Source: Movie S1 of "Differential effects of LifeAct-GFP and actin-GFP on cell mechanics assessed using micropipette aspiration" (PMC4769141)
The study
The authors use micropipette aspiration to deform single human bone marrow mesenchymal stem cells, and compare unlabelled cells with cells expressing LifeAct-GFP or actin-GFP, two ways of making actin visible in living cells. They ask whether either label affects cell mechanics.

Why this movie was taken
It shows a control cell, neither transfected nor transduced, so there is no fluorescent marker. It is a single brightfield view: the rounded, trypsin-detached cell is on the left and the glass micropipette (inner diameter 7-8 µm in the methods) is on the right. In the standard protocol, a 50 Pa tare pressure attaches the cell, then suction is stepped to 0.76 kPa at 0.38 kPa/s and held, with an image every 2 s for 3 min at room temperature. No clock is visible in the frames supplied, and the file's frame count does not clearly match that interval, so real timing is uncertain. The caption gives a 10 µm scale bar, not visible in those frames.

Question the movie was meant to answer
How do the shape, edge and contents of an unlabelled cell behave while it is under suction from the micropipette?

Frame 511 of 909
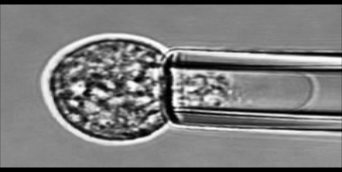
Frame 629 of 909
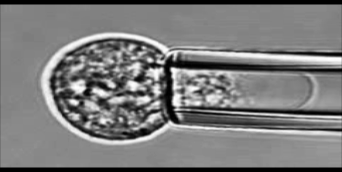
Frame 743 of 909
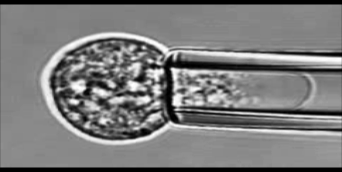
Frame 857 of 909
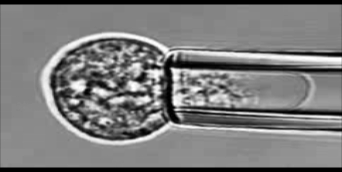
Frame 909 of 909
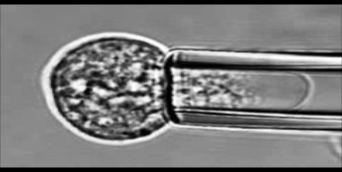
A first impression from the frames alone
Tip withdraws while the organelle core still moves forward, so the clear cap shortens from both ends. Frames: the tip peaks near 3.9 bore widths past the mouth around frames 467-571 and ends about 1 µm behind that. Tongue granules keep sliding inward, with the diffuse organelle front ahead of them, and the rear margin stays nearly still. Knowledge: passive creep under constant suction should slow towards zero, not reverse, and a simple loss of suction gives the core no obvious reason to keep advancing. Inference: a new cortex may be contracting weakly under the cap while the core relaxes and fluid seeps back through it. A small fall in suction plus delayed core relaxation remains possible. Tongue length alone would hide this two-way motion.

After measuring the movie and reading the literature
Aspirated bleb tip creeps back as core advances
In one stem cell held by suction in a glass pipette, the clear membrane bubble at the front draws back about 1 µm over the last minute or so while the grainy contents behind it keep creeping forward by about the same amount; why it does so was not tested.

The tests that would settle the cause, a pressure record and a myosin inhibitor, do not exist for this cell. It also carries no actin marker. What follows is a firm measurement in one cell and an untested explanation.

When suction pulls the membrane off a cell's actin cortex, the clear bleb that forms usually creeps into the pipette and levels off. Here it reverses. Each real image is repeated about ten times, so the file holds 91 images over about three minutes. Measured against the pipette mouth, the membrane tip peaks about 102 s in and then withdraws 5.3 pixels, about 1 µm, far above the tracking noise. Over the same period seven of seven granule patches behind it move forward, by 3.7 to 5.7 pixels. The clear cap shortens from both ends. Mouth drift is under one pixel and in the opposite direction, sharpness is steady, and the one refocus is well before the peak.

This is not a general behaviour in the movies. The overall tip reverses in one of four cells. The closest match, the single-bleb actin-GFP cell in S6, advances to the end, as its core does. In the LifeAct cell of S2/S3 individual blebs draw back and, in two of three row bands, newer cortex moves back while the old cortex moves forward; in the third band the newer cortex stays put. The other LifeAct cell, S5, shows no clear retreat.

Ordinary bleb retraction by a newly built cortex is the likeliest cause, by analogy with S3 and earlier papers. A fall in suction is the main rival. The core slows by nearly half while the tip is turning round, which suits that rival as well as normal creep; afterwards it holds about 0.06 px/s while the tip goes on retreating, which suits it less. Fluid seeping back through the core was not shown: body height rises slightly, the rear moves in slightly, and the volume estimate is too large to trust.

The paper describes the new cortex, not the retreat; its length curves are group summaries. Retreat itself is known. The same group reported that 8-10% of such cells shorten between 120 and 180 s. An earlier study attributed peaked creep curves to contraction and did not see them after cytochalasin D. A chondrocyte study has a class 'one bleb with retraction'. What remains new is the measured opposite motion of tip and core, in one cell: a small addition to a known behaviour.

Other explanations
Fall in suction: about 22%. The deciding test, a pressure log, does not exist. FOR: mean core speed falls from 0.106 to 0.084 to 0.059 px/s between 82 and 140 s, just as the tip goes from +0.060 to -0.018 to -0.071 px/s; a peristaltic pump could drift. AGAINST: ordinary creep also slows, and after that the core holds 0.059, 0.060 and 0.063 px/s from 122 to 178 s while the tip goes on retreating. A small loss with delayed core relaxation is not excluded.
Water loss, or membrane shrinkage without contraction: about 10%. FOR: one optical section only; a retraction model needs membrane shrinkage as well as cortex pull; the rear moves slightly inward. AGAINST: body height does not fall.
Focus, pipette drift or video artefact: about 3%. AGAINST: sharpness stable, mouth drift opposite in sign, core moves the other way, refocus over 100 frames earlier.

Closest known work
Nearest: PMC4255193 (opened; same group, hMSCs, 0.755 kPa, 180 s). 8-10% of cells retract between 120 and 180 s, and a new cortex forms in blebs. Same cell type, protocol and time window; the passages read do not separate tip from core.
PMC2500016 (opened): hMSC curves that peak before equilibrium ('deviation 2'), attributed to contraction, not seen after cytochalasin D. Length only in the passage read.
PMC4769095 (opened): aspirated chondrocytes classed as one bleb without retraction, one bleb with retraction, or multiple blebs; its Fig 5C marks initial and new cortex. Chondrocytes; opposed motion not measured in the passages read, and Fig 5C itself was not viewed, so it may show it.
PMC4632591 (opened): free blebs, retraction by a re-formed cortex over 1-2 min; its model needs membrane shrinkage too. No suction.
PMC3439462 (opened): cortex breakdown, blebbing and remodelling in aspirated chondrocytes; no retraction in the passages read.
Left as new: only the measured opposite motion of tip and granular core, in one cell.

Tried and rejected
Wall phase tracking along the pipette axis gave meaningless x shifts (up to -20 px) because the wall has no features along x; the mouth edge was used. Two scripts failed or gave no output and were replaced by checks. Tip tracking before image 40 is unreliable (rim out of focus). The texture-threshold front depends on the threshold and mixes arriving organelles with motion, so granule patches were preferred. The body-volume estimate is noisy and too large to be explained by the cap, so it is not used as support. The S3 ridge tracker jumps between bands late on (for example 162 to 174 px); values after jumps were not used, and the 76-84 band, which shows no retreat, is reported as contrary. My first version said that the core does not slow as the tip reverses; that holds only after about 122 s and has been corrected.

